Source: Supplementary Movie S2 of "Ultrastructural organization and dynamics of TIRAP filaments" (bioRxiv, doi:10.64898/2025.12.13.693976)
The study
TIRAP (MAL) is an adaptor in Toll-like receptor signalling, with an N-terminal phosphoinositide-binding motif and a C-terminal TIR domain. The authors study how full-length human TIRAP behaves in solution, on artificial membranes and in cells, and what the N-terminal motif does.

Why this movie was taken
It belongs to a cell-free series comparing two protein concentrations (1 and 10 µM) and two membrane compositions (with or without the phosphoinositide PIP2). Here, purified His6-tagged TIRAP at 10 µM, labelled with 1 µM of the dye Dy547-trisNTA, was applied to a glass-supported bilayer of the neutral lipid DOPC, without PIP2, at 37°C. There are no cells. Imaging is TIRF, which detects fluorescence at or very near the membrane. Blue is a false colour for the dye on TIRAP; brighter means more labelled protein. Single panel. Recorded at 1 frame per second for 400 s and shown with 50-frame temporal binning; the printed clock runs from 0 to 400 s. Scale bar 2 µm.

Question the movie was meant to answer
How do the amount, shape and distribution of TIRAP signal on a neutral membrane change over time, if at all?

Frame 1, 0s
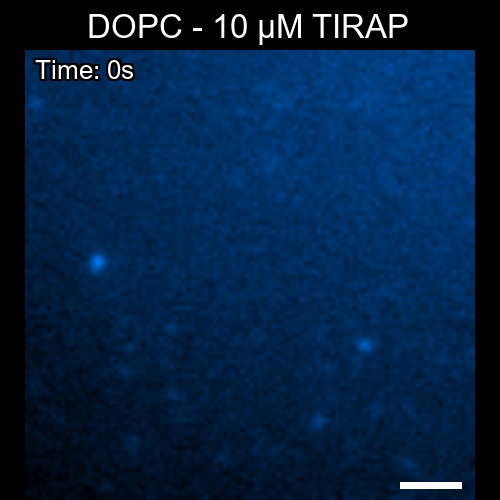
TIRAP normally bridges activated Toll-like receptors to MyD88 at the plasma membrane. Its basic N-terminal motif binds phosphoinositides such as PIP2, and its C-terminal TIR domain pairs with other TIR domains and, in earlier in vitro work, can assemble into filaments. This cell-free experiment removes receptors, MyD88 and PIP2, leaving 10 µM TIRAP over a bilayer of DOPC, a zwitterionic lipid with no net charge. It therefore asks whether concentrated TIRAP can bind or assemble at a membrane without its lipid partner. The dye binds the His tag and is tenfold scarcer than the protein, so at most about one TIRAP in ten is labelled.

At the start, little TIRAP is concentrated at the membrane: one bright punctum, two weaker ones and a few barely visible spots stand out from a diffuse haze, with no filaments or patches. The haze probably combines TIRAP and free dye in solution with any weakly bound, mobile protein; its gradient across the bilayer may simply be uneven illumination. The puncta are compact and near the resolution limit, so their true shape is hidden. They could be small TIRAP oligomers, preformed aggregates that settled, or protein caught at bilayer defects. One frame cannot show whether they grow.

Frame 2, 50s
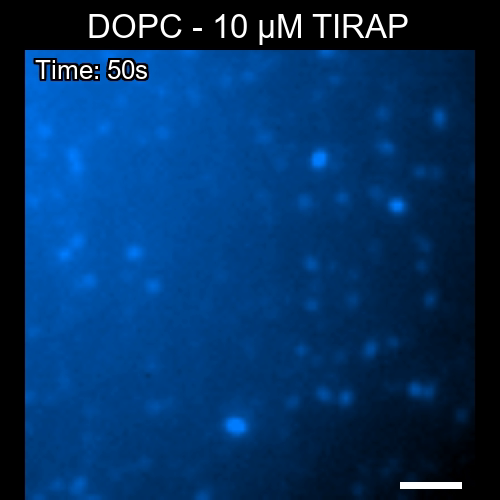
TIRAP now appears at the DOPC bilayer as dozens of discrete puncta, where only a few stood out before, so concentrated protein seems to collect at a neutral membrane without PIP2. Three puncta are much brighter than the rest and probably hold more labelled TIRAP. A few are paired or slightly elongated, more likely unresolved neighbours than filaments. Oligomers may be forming through TIR-domain contacts, either on the bilayer or in solution before landing; adsorption at bilayer defects remains possible. If this frame averages 50 s, its sharp puncta are nearly immobile, although averaging also reveals spots lost in the noisier first frame.

The haze looks brighter, but each image appears scaled to its own brightest spot, so this rise does not show that more TIRAP has reached the membrane. The haze gradient has also reversed, the brightest starting punctum is gone, and the new bright puncta have no counterpart at the start. The field or the illumination has probably changed, so growth of individual puncta cannot be traced across this interval.

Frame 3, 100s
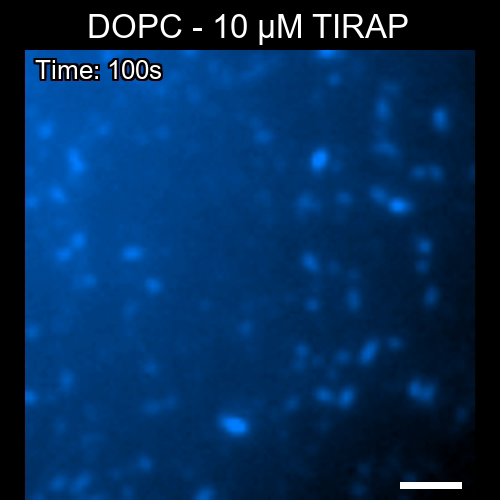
TIRAP assemblies are now growing in place on the DOPC bilayer, and several are lengthening. Most puncta seen at 50 s can be matched at the same positions, so the assemblies are essentially immobile and, unlike in the previous interval, can be followed individually. The brightest one nearest the scale bar has stretched from a compact spot to an oblique body about 1 µm long, and others have become short rods. Because the rods point in different directions, stage drift or a focus error is unlikely to explain them. TIRAP is probably adding to existing assemblies through TIR-domain contacts, perhaps as short filaments, which makes my earlier preference for unresolved neighbours less secure. New protein landing beside a punctum could still look similar.

TIRAP also appears at sites that were empty or barely visible, suggesting continued nucleation or landing. The haze looks dimmer, but because each image appears scaled to its brightest assembly, that could simply mean this assembly has gained TIRAP; bleaching, weaker illumination or loss of soluble TIRAP are alternatives. The evidence for growth is therefore the change in shape and the newly occupied sites, not the brightness.

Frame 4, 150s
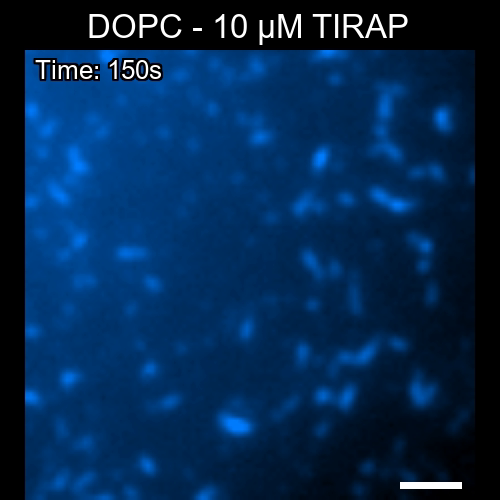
TIRAP assemblies are now elongating into short filament-like structures on the neutral bilayer. Many fixed puncta gain length with little gain in width, as expected if TIRAP adds mainly at the ends, probably through TIR-domain contacts. One faint rod right of centre extends from roughly 0.8 to 1.4 µm, or about 10 nm/s, while the brightest assembly barely lengthens, so growth is uneven and not predicted by initial brightness.

Neighbouring assemblies also become connected: two separate puncta now form a continuous curved body about 1.5 µm long, and another group forms a branched-looking chain. Because the original bright parts stay in place, growth into the gaps fits better than puncta moving together. True branching cannot be told from touching or crossing filaments at this resolution, and TIRAP collecting along bilayer defects remains possible.

New weak puncta also appear, especially on the hazier side, so nucleation or landing continues alongside elongation. PIP2 is therefore not strictly required for this assembly at 10 µM.

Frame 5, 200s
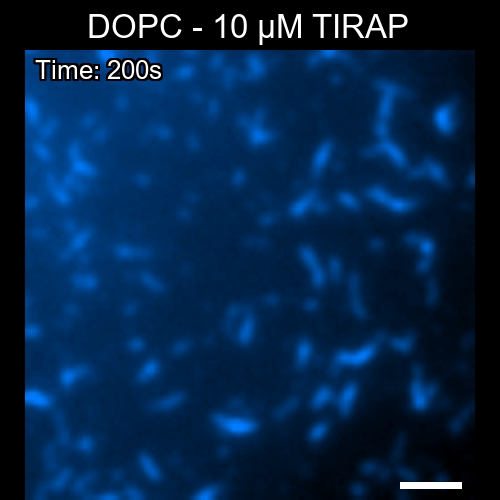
TIRAP on the neutral bilayer is now mostly lengthening existing assemblies, with fewer clear additions at empty sites than before. Several short rods reach roughly 1.3-1.5 µm while staying narrow, which favours addition at their ends. The brightest assembly, which had barely lengthened by 150 s, now extends tapered ends to about 1.5 µm. The faint rod right of centre gains only about 0.2 µm and curves, so it has slowed.

The beaded upper-right chain has filled into a nearly continuous branched structure. Elsewhere, V- and hook-shaped assemblies extend arms, and a faint arc appears beside a rod near the centre. Perhaps one TIRAP cluster seeds several filaments through TIR-domain contacts; overlapping filaments or growth along bilayer defects could look the same.

The haze falls again, and one rod on the hazier side dims without shortening. Both are dimmer relative to the brightest assembly, which appears to set the display range, so TIRAP gain by that assembly, bleaching or weaker illumination could all explain them. The falling haze does not prove that soluble TIRAP is being depleted.

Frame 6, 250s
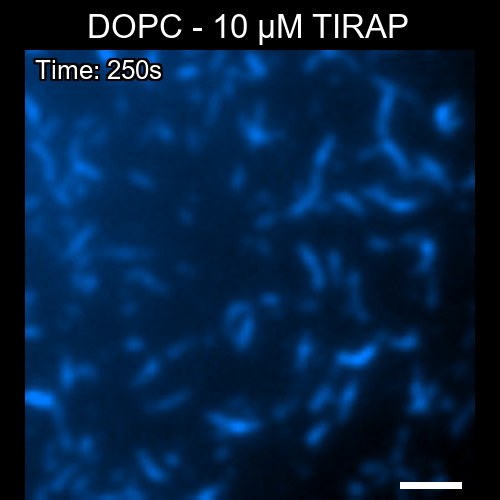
TIRAP assemblies are now joining into longer filament-like structures, with end growth continuing and only a few new puncta. Above centre, two separate rods have become one curved strand nearly 3 µm long. Both originals stay in place while the roughly 0.6 µm gap fills, so growth from one or both ends fits better than sliding together. Whether the strand is one continuous polymer or two abutting filaments is unresolved.

Near the centre, the arc beside its rod now forms a nearly closed loop about 1.5 µm long. TIRAP filaments are therefore probably flexible or intrinsically curved, although assembly around a bilayer defect could give the same outline. On the hazier side, a punctum has become a short rod and another has extended into a curved strand. The faint rod right of centre has nearly stalled, so growth remains uneven.

Several assemblies look dimmer as they lengthen while the haze also falls. The brightest body is now a different one, at the edge of the hazier side, and it appears to set the display range, so the others may be dimmer only by comparison; bleaching is also possible. None of them shortens, so nothing here indicates disassembly.

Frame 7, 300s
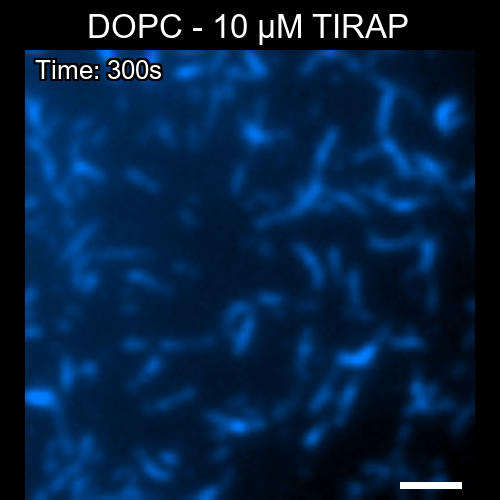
TIRAP assemblies are linking into a sparse, still-patchy network, now mainly by lengthening and contact, with few clear new puncta. The curved strand above centre has grown from nearly 3 to about 4 µm by becoming continuous with a small neighbouring assembly, and faint signal on its other side now reaches the adjacent rod, giving a Y-shaped junction. That junction is brighter than the arms, as expected if filaments overlap or bundle, though true branching would look similar. Farther right, a punctum and the arm of a hook-shaped assembly have joined across a gap of roughly 0.5 µm.

On the hazier side, faint rods lengthen by a few tenths of a micrometre, to nearly 2 µm. One oblique rod grows from about 1 to 1.7 µm, taking in a faint spot beyond its end, and now lies flatter. Its brighter end has moved about 0.3 µm while neighbouring assemblies stay put, so some filaments probably pivot or flex while only partly attached, qualifying my view of them as immobile. The loop near the centre remains open, more like a hook, so growth around a defect is not needed to explain it.

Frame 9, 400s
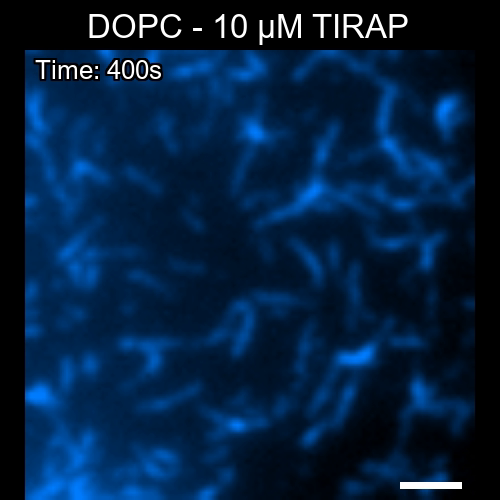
TIRAP assemblies keep lengthening and meeting, turning separate filaments into a more connected but still open network, with few clear new puncta over these 100 s. Growth is slowing: near the centre a short body extends from about 0.9 to 1.6 µm by 350 s, roughly 13 nm/s, then barely changes, and total filament length gains only a few percent in the last 50 s. A nearby rod on the hazier side still gains about 0.5 µm over the whole interval, so the slowdown is not uniform.

Contacts now account for much of the change. By 350 s a punctum and a rod have joined end to end, and by 400 s an oblique filament meets them, making a T. The rod's other end already meets the central hook by 350 s, where the hook's arm turns outward. The arm may have bent or regrown, or the rod may have grown up to the hook. Overlap, bundling and branching remain indistinguishable.

One corner of the hazier side behaves differently: filaments and haze there brighten strongly, mostly after 350 s, while most of the bilayer dims slightly. TIRAP may be accumulating locally, in the evanescent field or just above it, although a shift in illumination could contribute. Elsewhere filaments persist without shortening. At 10 µM, TIRAP can therefore build stable filament-like assemblies on neutral DOPC; whether PIP2 accelerates or redirects this needs the paired movies.

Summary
TIRAP normally uses its N-terminal motif to bind PIP2 and its TIR domain to pair with other TIR domains. Here, 10 µM TIRAP assembled on neutral DOPC without PIP2, receptors or MyD88. At 0 s only a few puncta stood out from a diffuse haze. By 50 s there were dozens, though the field or illumination had probably changed. From 100 s most stayed in place, so individual assemblies could be followed as they became short rods. From 150 to 250 s the rods lengthened while staying narrow, as expected for addition at their ends, probably through TIR-domain contacts, and clear new puncta became scarcer. From 250 to 400 s, growing filaments met their neighbours, giving strands about 3-4 µm long, Y- and T-shaped junctions and a sparse, open network; growth slowed in the last 50 s, while one corner brightened. This order suggests early nucleation or landing, then elongation, then contact. The haze and some filaments dimmed without filaments shortening, but each image appears scaled to its brightest body, so this separates neither bleaching nor depletion from display scaling.

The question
The movie answers this clearly for shape and distribution, only partly for amount. TIRAP signal changes from sparse puncta (0 s) to many puncta and short rods (100 s), narrow filament-like structures (200 s), then joined, curved strands in an uneven, open network (250 and 400 s). Assembled TIRAP covers more of the membrane, so its amount there probably rises. It cannot be quantified, because at most about one molecule in ten is labelled and brightness is not comparable between frames. PIP2 is not strictly required at 10 µM; in earlier work the isolated lipid-binding motif also folded on zwitterionic micelles (PMC5320522), one possible route to DOPC. The paired movies add context, one field each. At 1 µM on DOPC, TIRAP stays as round, fixed puncta to 400 s, so filament growth depends on concentration. At 10 µM with PIP2, puncta are about twice as dense at 50 s and a fuller mesh forms by 400 s, so PIP2 probably promotes assembly without being essential.

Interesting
First, growth is uneven in time and place. The brightest body near the scale bar doubles to about 1.5 µm by 200 s, then mainly sprouts side arms; one near the upper-right edge thickens into a crescent, while faint rods reach 2 µm. Bright bodies may be bundles or aggregates with few free ends. The pattern is fairly clear, the cause a guess. Adding a second dye colour midway, on pre-labelled protein, would show where TIRAP adds.

Second, filaments may bend: one rod swings flatter by 300 s, and the central loop of 250 s is a hook meeting a neighbouring rod by 350-400 s. TIRAP filaments may be flexible and only partly attached, though regrowth or the rod growing up to the hook would look alike. Low to moderate confidence; faster imaging or high-speed AFM could test this.

Third, the upper-centre punctum at 100 s bears several arms by 200 s, and the Y-junction is brighter than its arms. One cluster may seed several filaments, or filaments may overlap or bundle. Low confidence; super-resolution or electron microscopy, plus TIR-interface mutants, could separate these.

